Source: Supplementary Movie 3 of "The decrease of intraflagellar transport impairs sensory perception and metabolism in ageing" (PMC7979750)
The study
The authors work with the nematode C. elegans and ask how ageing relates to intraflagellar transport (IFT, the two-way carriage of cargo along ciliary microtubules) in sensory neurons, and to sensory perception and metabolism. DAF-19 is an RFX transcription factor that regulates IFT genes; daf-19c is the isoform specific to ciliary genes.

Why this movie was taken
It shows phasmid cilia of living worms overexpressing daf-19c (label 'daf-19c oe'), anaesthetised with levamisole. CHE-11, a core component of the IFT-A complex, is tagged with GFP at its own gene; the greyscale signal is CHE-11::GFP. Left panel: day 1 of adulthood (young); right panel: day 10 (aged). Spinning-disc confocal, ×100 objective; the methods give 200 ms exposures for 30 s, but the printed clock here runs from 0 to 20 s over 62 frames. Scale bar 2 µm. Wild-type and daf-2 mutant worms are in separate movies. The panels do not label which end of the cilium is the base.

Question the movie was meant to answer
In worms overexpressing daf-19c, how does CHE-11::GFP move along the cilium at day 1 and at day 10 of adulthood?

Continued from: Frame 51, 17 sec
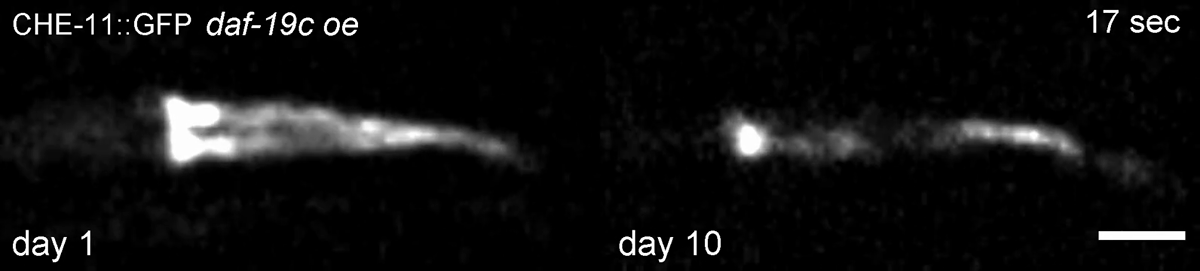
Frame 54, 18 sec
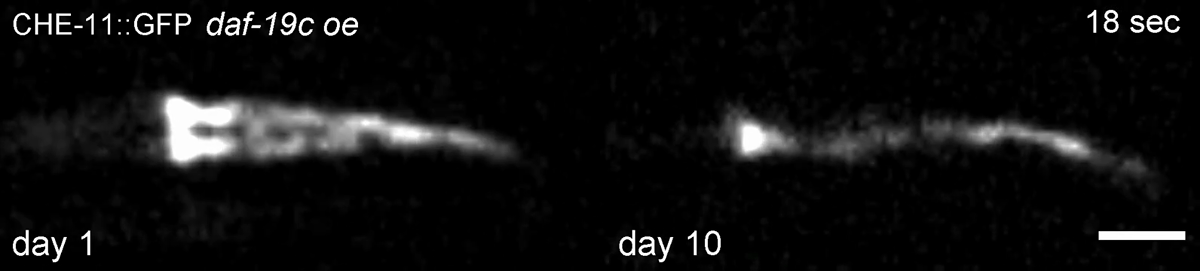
The young cilia draw both strands' cargo into another knot at the convergence, then send it on. A CHE-11 patch advances about 0.4 µm in the first frame step as it brightens, then its peak moves about 0.2 µm per step as it elongates and dims. Trains on the two strands lining up and then slipping out of register fit this sequence, though a brief slowdown cannot be excluded. The train ahead runs on at about 1.1 µm/s. On one strand behind, a patch covers about 0.6 µm in two steps, roughly 1 µm/s, while the patch following moves about half as far. Trains slower near the base would fit kinesin-II giving way to OSM-3 over the proximal cilium. A dark gap opens on the neighbouring strand as its train clears.

In the aged cilium, the train I have followed from the base moves about 0.9 µm tipward to the end of the bright stretch, about 0.1 µm of it from a small shift of the animal, and faint CHE-11 now bridges to the tip pool. This suggests the edge that looked fixed at 17 s is not a firm barrier. Mid-shaft signal spreads without clear direction, and no inward run can be followed.

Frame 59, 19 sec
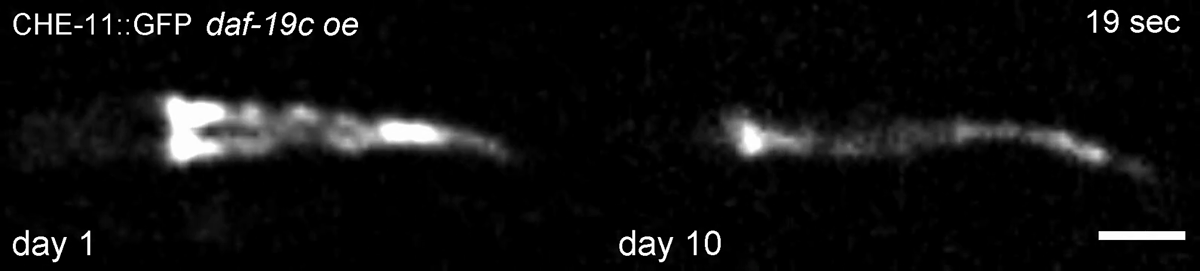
The young cilia build another knot where the strands meet, and it moves on more slowly than the train ahead. The leading CHE-11 patch runs about 1.2 µm into the distal segment in three to four frame steps, near 1 µm/s, then fades near the tip. The knot behind covers only about 0.8 µm in four steps, about 0.6 µm/s, brightening and lengthening as its front outpaces its rear. Cargo from both strands merging imperfectly would stretch it in this way, though a real slowdown is possible. A patch on one strand moves outward about 1.2 µm. On its neighbour, the peak shifts about 0.2 µm baseward, too little to separate dynein-2 return from a change of patch.

In the aged cilium, the leading train gains about 0.5 µm early, then nearly stops short of the dim tip pool, so cargo slows at this end even though it has passed the earlier edge. Behind it, a mid-shaft patch moves outward about 1.1 µm in a second and merges into the faint strand leading to the outer stretch, so supply continues. The basal pool extends outward, probably loading another train.

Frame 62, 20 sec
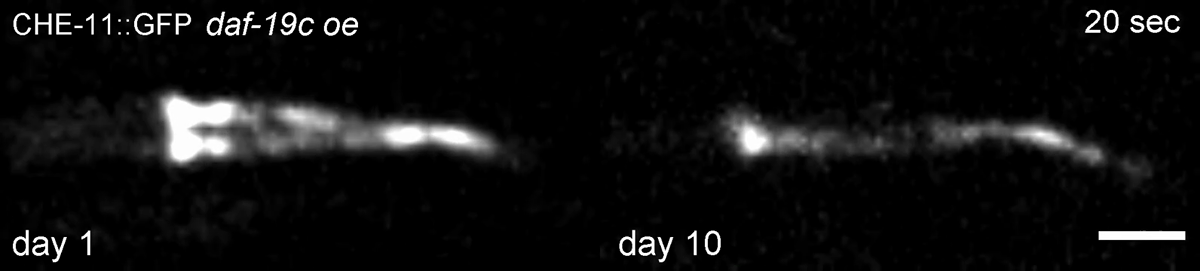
The young cilia clear the knot at the convergence and refill the place behind it. CHE-11 there separates into two knots. The outer advances about 0.7 µm in three frame steps, roughly 0.7-1 µm/s. The inner probably contains the next train, which ends about 1 µm behind, although splitting of one train could look similar. Patches start to pinch off the basal pools, so launching continues.

In the aged cilium, the patch at the outer edge fades in place while the one behind it brightens and shifts about 0.4 µm baseward, so the brightest point jumps back by about 1 µm without any patch travelling that far. Dynein-2 return is possible, but cargo dispersing at the edge as another train arrives behind is equally plausible. The basal extension breaks away as a faint patch, consistent with release of the loading train.

Over the movie, trains move outward at both ages, speeding up as they leave the base. They run somewhat slower at day 10 and slow further near the end of the aged cilium. Inward transport remains unresolved, and any benefit from daf-19c needs the wild-type comparison.

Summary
Phasmid neurons supply their cilia by IFT: kinesin-II and OSM-3 are known to carry trains outward, and dynein-2 returns them. In this movie, CHE-11::GFP marks IFT-A pools at the presumed bases and trains that run tipward from them throughout. In the day 1 cilia, trains leave both basal pools repeatedly and independently, start at about 0.5 µm/s, speed up over the first 3 µm, and pass the point where the strands meet with little or no delay. Cargo looks brightest there because two cilia overlap and their trains align. Distal knots spread and fade near the tip without lasting build-up. In the day 10 cilium, trains are visible from the first second. One can be followed from the base at about 9 s to the end of the bright stretch at about 18 s. Trains slow at that end, and a dim tip pool persists beyond a gap that fills and reopens. Its signal fades over the movie, at least partly by bleaching. Weak baseward steps at both ages are too uncertain to call return trains.

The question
CHE-11 moves outward in discrete, repeated trains at both ages. At day 1, speed rises from about 0.5 µm/s just beyond the basal pool to about 1.2 µm/s by 3 µm, and stays at 1.1-1.3 µm/s nearly to the tip. At day 10 it rises from about 0.4 to 0.85 µm/s over the same distance, reaches about 1.0 µm/s at 5-6 µm, and falls to 0.5-0.8 µm/s toward the end. Aged transport is therefore somewhat slower, but intact. In the companion wild-type movie, which has the same frame timing, trains run at about 1.1 µm/s at day 1 but only 0.35-0.5 µm/s along the shaft at day 10. Aged daf-19c cilia thus keep roughly twice the wild-type speed in these examples, consistent with preserved transport; one field per age and genotype cannot prove it. Published retrograde trains are smaller than anterograde ones (PMC5331336), so faint return traffic may be hidden.

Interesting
First, trains accelerate within about 3 µm of the base at both ages. This fits kinesin-II handing over to OSM-3 just beyond the transition zone (PMC11043347). I am fairly sure of the acceleration; the motors are inferred. Two-colour imaging of both motors in young and old worms would test whether the handover shifts with age.

Second, the day 10 bright stretch ends before a persistent tip pool. It could be a turnaround store, a bend leaving the focal plane (phasmid tips are commonly bent, PMC5331336), or two cilia of unequal length. Slowing at the end of the stretch is clear; its cause and its link to age are not. Labelling one neuron and imaging in depth would separate these.

Third, basal pools lengthen, then shorten as patches separate, and the two day 1 pools do so independently. This suggests that each cilium assembles and releases trains in pulses. I am moderately sure, because the display saturates there. Unsaturated kymographs with a transition-zone marker could measure release intervals.

